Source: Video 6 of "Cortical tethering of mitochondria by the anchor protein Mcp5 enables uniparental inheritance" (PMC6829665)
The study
The authors use fluorescence microscopy of fission yeast (Schizosaccharomyces pombe) to follow the mitochondria of the two parental cells through mating, meiosis and spore formation, and test whether the meiosis-specific cortical protein Mcp5, known as an anchor for the motor dynein, has any part in how they are distributed.

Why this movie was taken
It is the live, long-term view of a cross in which both parents lack Mcp5 (mcp5 deletion; strains VA066 x VA074). Mitochondria of one parent carry the inner-membrane protein Cox4-RFP (magenta), those of the other Cox4-GFP (green); overlap of the two appears whitish. Single merged panel; no marker for nucleus, microtubules or cell outline. Cells chosen for such movies were about to fuse or already in the early (horsetail) stage of meiosis. Confocal imaging, one frame every 15 min for 12 h, corrected for bleaching; printed clock in hours:minutes. No scale bar in the frames; camera pixel 108 nm, but whether the file was rescaled is unsure. Parts of neighbouring cells may show at the edges.

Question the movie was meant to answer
Without Mcp5, where are the two parents' mitochondria relative to each other in the cell, and does this change over time?

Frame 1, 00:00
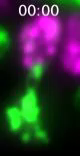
Two mating fission yeast cells bring their mitochondria into one shared cytoplasm. Normally, starved partners fuse at their tips and their nuclei join. Dynein, anchored at the cortex by Mcp5, then pulls on astral microtubules to sweep the nucleus back and forth (the horsetail stage) before two meiotic divisions and the packaging of four spores. Mcp5 resembles budding yeast Num1, which also tethers mitochondria to the cortex, so it might likewise hold each parent's mitochondria in place. Here both parents lack Mcp5. Cox4-RFP and Cox4-GFP mark the two parental populations, so the test is whether they stay apart or intermingle without this anchor.

At the start they are still largely segregated. The RFP-marked mitochondria form a thick, uneven cluster around a dimmer interior in one parental half, while the GFP-marked mitochondria lie in the other half as two large aggregates and smaller pieces. One GFP-marked mitochondrion sits at the boundary, touching the RFP population, probably near the mating junction. Overlap is slight, limited to a paler patch or two among the RFP-marked mitochondria. Without an outline or nuclear marker, I cannot tell whether the cells have already fused, so this separation may simply reflect their separate origins rather than active retention.

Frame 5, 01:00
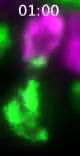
The two parental mitochondrial populations reorganise mostly within their own halves, meeting only at their shared border. The boundary GFP-marked mitochondrion shifts toward the RFP population, turns paler from about 00:30, and by 01:00 lies flattened along its edge. This could be close apposition blurred by the optics, or membrane fusion mixing the inner-membrane proteins. If the cells have fused, newly made Cox4 could also be imported into either parent's mitochondria. A largely empty gap still separates this mitochondrion from the main GFP mass, so there is no wholesale invasion.

The RFP-marked pieces join into a more continuous rim around the dim interior. The two GFP aggregates merge in outline around 00:30 and then part again, while the smaller pieces at the far cell end become a curved band. Mitochondria therefore remain mobile and line the cell periphery without Mcp5, probably shaped by fusion, fission and crowding from the nucleus or vacuoles. Segregation persists so far, although an hour is too short to rule out later mixing.

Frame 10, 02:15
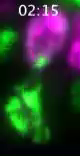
The two parental mitochondrial masses keep their places for another 75 minutes without Mcp5, although a little GFP-marked signal begins to spread into the partner's half. The boundary GFP-marked mitochondrion stays docked at the edge of the RFP-marked rim. It looks most mixed at 01:30, then rounds up and by 02:15 is no more mixed than at 01:00, which argues against steadily progressing membrane fusion and favours close apposition. Beyond it, GFP signal in the interior and outer flank of the RFP half rises slowly but remains faint. A neighbouring RFP-marked cell gains almost none, so the two cytoplasms are probably already joined.

In the GFP-marked half, the two aggregates remain on opposite sides of a dimmer core, probably pressed outward by a nucleus or vacuoles. The one facing the partner is blunter by 01:30, when neighbours also shift in what looks like a video encoding step, so this cannot be timed. The other lengthens along the cell side and looks pinched in two at 02:15, by fission or a bend out of focus.

In other work, horsetail movement requires Mcp5 (PMC1885245), so reduced cytoplasmic stirring might itself limit mixing; nuclear movement cannot be seen here.

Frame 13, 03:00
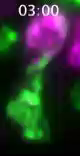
The GFP-marked mitochondria now reach across the formerly empty gap and along the edge of the partner's half, so mixing begins at the periphery of the RFP territory. The GFP aggregate facing the partner extends a thin tip by 02:30, and by 03:00 a short chain nearly links it to the boundary mitochondrion, which has stretched into an oblique strand. From this strand, weaker GFP signal continues along the outer flank of the RFP mass to a mixed crescent near its far tip. This would fit mitochondria threading through a shared mating neck and along the partner's cortex, making fusion of the cells more likely, though not proven. Mcp5 is evidently not needed for this extension, which might come from pushing, membrane fusion or microtubule-linked movement.

Meanwhile, the RFP population draws into a rounder mass, leaving a small piece beside the strand. The GFP aggregate along the cell side gives way to diffuse signal, with two bright foci at the far end. Neighbouring cells also change abruptly between 02:45 and 03:00, as at 01:30, so this is probably a video encoding step and the speed of these changes is uncertain. Inside the RFP mass GFP signal is still weak.

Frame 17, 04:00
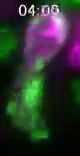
GFP-marked signal now spreads well into the RFP-marked half, so the two parental populations are mixing without Mcp5 even though the brightest masses stay apart. From 03:00 to 04:00, GFP signal in the RFP half rises by about 60%, first as a crescent along the outer flank and far tip, then over most of the territory. The GFP half loses about a quarter of its signal in the same hour, and a neighbouring RFP-marked cell gains almost none, so bleaching correction or bleed-through is unlikely to explain it. RFP signal also roughly doubles in the connecting region, which supports a shared cytoplasm. Mitochondria may be moving along the flank and fusing, or newly made Cox4-GFP may be imported into resident mitochondria.

The remaining GFP-marked mitochondria gather into a thick column along the cell axis, pointing at the partner, which absorbs the 03:00 chain by about 03:15. The boundary mitochondrion shortens and stays docked at the base of the RFP population. The mass along the cell side thins to one small piece around a dimmer core, probably through redistribution, although loss of focus could contribute. The brightest RFP-marked mitochondria concentrate on one flank.

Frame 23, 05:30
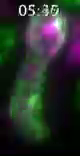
The two parents' mitochondrial markers now overlap through most of the zygote. GFP signal covers nearly the whole RFP half by 05:30, about 40% stronger than at 04:00, while RFP signal spreads through the connecting region and into the GFP half. At 03:00 about a tenth of the cell area carried comparable amounts of both markers; from 04:30 more than half does. The 04:30 step sharpens this change and also affects neighbours, but GFP signal rises in the RFP half before and after it, so the mixing is not just an encoding effect. Signal in both directions strengthens the case for a fused zygote with shared cytoplasm.

The overlap is strongest as a cap along the outer flank and far tip of the RFP half, away from the partner. Mitochondria travelling along the flank could reach it, as could newly made Cox4-GFP imported from shared cytoplasm. The boundary GFP-marked mitochondrion, docked since 01:00, is no longer distinguishable by 04:30, and a small RFP-marked patch sits in the connecting region. The GFP column narrows to a rod, which shortens by 05:30, and the RFP mass rounds up. Mixing remains unequal: the brightest RFP and GFP patches are still in their original halves.

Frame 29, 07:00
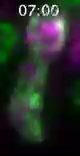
The zygote reaches a mixed but uneven state and, from 06:00 to 07:00, the arrangement is nearly static. About three-quarters of the cell area now carries comparable RFP and GFP signal, and GFP signal in the RFP half, highest at 06:00, eases slightly by 07:00. The RFP-marked mass stays concentrated within a mixed shell that is strongest along the outer flank. The GFP-marked rod is now a compact body with a dim gap between it and an elongated mass at the far end, while signal along the opposite flank weakens and becomes more evenly mixed. Mitochondria may be gathering around meiotic nuclei or prospective spores, but neither is marked. A faint GFP-marked strip runs through the connecting region to the RFP territory, next to the persistent small RFP patch.

The abrupt changes at 01:30, 03:00, 04:30 and 06:00 recur every 90 minutes and affect neighbours, so they probably reflect video encoding and cannot time mitochondrial movements. The mixing itself outlasts these steps. Seven hours without Mcp5 have therefore produced substantial mixing, as expected if this anchor normally holds each parent's mitochondria in place, though this zygote alone cannot show it.

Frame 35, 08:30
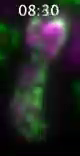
The zygote keeps its mixed but uneven mitochondrial distribution to 08:30, while the brighter masses break into smaller parts. The RFP population is now a large wedge tapering toward the partner, with a smaller lobe on the opposite flank, split off by a dimmer cleft. The compact GFP-marked body lengthens along the cell axis, and between 08:00 and 08:30 the mass at the far end breaks into patches, probably through mitochondrial fission or packing around forming spores. Several clusters in each half would suit spore packaging, but no spore boundary is visible.

Both markers remain on both sides. GFP signal still covers most of the RFP half, strongest in the cap at its far tip, and has stopped rising, which suggests that net spread has largely ended. In the GFP half, RFP signal along the flank away from the bright clusters now matches or exceeds GFP, so it cannot simply be bleed-through from bright GFP-marked mitochondria; migrants, membrane fusion or imported Cox4-RFP could supply it. GFP-marked mitochondria form a clearer strip along one side of the connecting region, while a mixed piece at the base of the RFP territory, distinct at 07:30, fades. The wedge and strip appear at an encoding step, so their onset cannot be timed.

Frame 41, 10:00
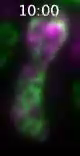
The GFP-marked mitochondria that remain in their original half resolve into two rounded clusters, as expected if each were gathering around or inside a developing spore. After 09:00, one arm of the cluster nearer the partner extends along the flank, so by 09:45 to 10:00 it curves around a dimmer core. The far-end cluster outlines a core at 09:15, then looks more evenly filled by 10:00. A nucleus or forming spore could occupy these cores, but without either marker, vacuoles remain possible. The split itself coincides with the 09:00 encoding step, so only the later reshaping can be timed.

The RFP-marked mitochondria remain a large mass with one bright focus and a smaller flank lobe, inside a shell that carries both markers. The GFP strip tapers into the neck beside the same small RFP patch without advancing. RFP signal continues between and beside the GFP clusters, where it is comparable to the GFP. The balance of markers in each half changes little over these 90 minutes, so the mixing established earlier without Mcp5 is being kept rather than sorted out again. If spores form from this arrangement, mitochondria carrying both markers would be available to spores at either end.

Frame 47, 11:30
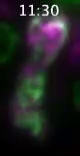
The two GFP-marked clusters are joined by a strand carrying both markers and then look separate again, so mitochondria there may still be plastic late in the movie. The strand is plain at 10:30, an encoding step, so its onset cannot be timed. It narrows through 11:00 to 11:15 into the foot of a V-shaped network, and by 11:30 a dim cleft replaces it, in which RFP signal is about as strong as GFP. Fission or retraction could explain this, as could movement out of focus, since the break rests on one frame. This link weakens my 10:00 suggestion that each cluster might already lie inside a spore: sealed spores should not share a mitochondrion, though overlapping ones could look joined.

The RFP-marked mass barely moves. Its overlap with GFP stays strongest at the tip farthest from the partner, and the mixed piece at its base does not advance before dimming by 11:30. Both halves continue to carry both markers in a nearly constant balance, so without Mcp5 the mixed state persists to 11.5 h, with the brightest RFP and GFP mitochondria still biased toward their original ends.

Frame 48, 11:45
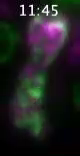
The zygote's mixed mitochondrial distribution holds over this quarter hour, with only local adjustment. The dim cleft between the two GFP-marked clusters, where RFP signal is about as strong as GFP, is still there. The break noted at 11:30 therefore now rests on two frames and is less likely to be a momentary flicker, although a lasting focus shift could still mimic fission or retraction. The cluster nearer the partner keeps one bright focus among dimmer patches, and no spore boundary can be seen.

In the other half, the RFP-marked main mass and flank lobe look slightly more continuous near the far tip, a change too small to call fusion. The GFP overlap remains as a cap at that tip, and the faint GFP signal at the base does not advance.

Without Mcp5 this zygote thus reaches 11:45 with both markers in both halves and only a bias of each toward its own end. Whether that bias reflects another tether or simply limited mitochondrial movement once spores begin to form cannot be told here.

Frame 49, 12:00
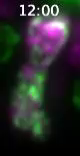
By 12:00 the zygote remains mixed but uneven: both parental markers occupy both halves, with the brightest RFP-marked mitochondria at one end and the brightest GFP clusters toward the other. Overlap still caps the RFP half's far tip, and mixed signal runs through much of the GFP half. Membrane fusion, migrating mitochondria or import of newly made Cox4 could each have produced this.

The whole picture, including neighbouring cells, brightens by about 30% between 11:45 and 12:00, at another 90-minute encoding step. The balance of the two markers in each half does not change with it, so the stronger cap is not a fresh wave of mixing but the earlier distribution shown more brightly. The GFP population appears as several patches, with mixed signal bridging part of the cleft, so the complete break inferred at 11:30 to 11:45 is doubtful. No spores can be identified.

Compared with 00:00, when the markers shared only their border, the two populations have intermixed substantially without Mcp5 and have not separated again. This is what loss of a tether predicts, although this zygote alone cannot show what Mcp5 normally prevents.

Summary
Fission yeast mating brings two mitochondrial populations into one zygote, where anchoring, motility, membrane fusion and fission, and crowding by nuclei or spores could decide whether they mix. Here both parents lack Mcp5. At 00:00, RFP- and GFP-marked mitochondria occupy separate halves, meeting at one boundary mitochondrion. By 03:00, GFP-marked mitochondria reach through the junction, with weaker GFP signal along the outer flank of the RFP territory. From 03:00 to 06:00, GFP signal spreads over nearly the whole RFP half while the GFP half dims, and RFP signal spreads through the connecting region into the GFP half. Cell area with comparable amounts of both markers grows from about a tenth at 03:00 to more than half at 04:30 and about three-quarters at 06:00. This mixed state then persists to 12:00, although the brightest RFP and GFP clusters stay toward their original ends. Redistribution, membrane fusion or import of newly made Cox4 could explain it. No spores can be identified.

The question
Answered for this zygote. Without Mcp5, the parental mitochondria begin apart and become substantially intermixed, mostly between 03:00 and 06:00, and do not separate again by 12:00. Encoding steps every 90 minutes blur exact times, but the rise continues between steps and a neighbouring RFP-marked cell gains almost no GFP signal. Three-dimensional views from the same study agree: almost all mitochondria in an mcp5-deleted zygote and ascus carry both markers, whereas those in a wild-type horsetail zygote carry one or the other. The live wild-type comparison is less clean: one zygote stays largely segregated, while another, already overlapping at the start, shows considerable overlap. The result fits the published model that Mcp5 anchors mitochondria near the cell poles and so keeps the parents' mitochondria apart (PMC8129777). This movie alone cannot distinguish moving mitochondria from exchanged marker protein.

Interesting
First, overlap is strongest at the RFP half's far tip and outer flank (04:30 to 12:00), not the junction. GFP-marked mitochondria may run along the flank, where a strand is visible at 03:00, or resident mitochondria may import new Cox4-GFP. I am confident of the location, not the cause; photoconverting one parent's mitochondria after cell fusion, with new synthesis unmarked, would separate these.

Second, exchange looks asymmetric: by 06:00 nearly half of the GFP signal lies in the RFP half, while only about a third of the RFP signal lies in the GFP half. Parents may differ in mitochondrial dynamics, or the markers in stability and bleaching correction. Confidence is low; swap the tags between mating types and measure total signal in three dimensions.

Third, a small RFP patch persists in the connecting region from about 04:30 to 12:00. A local tether, obstruction by a nucleus, or trapping outside forming spores could hold it there. I am moderately sure it persists, unsure it is one mitochondrion; image it faster with nuclear and forespore-membrane markers.

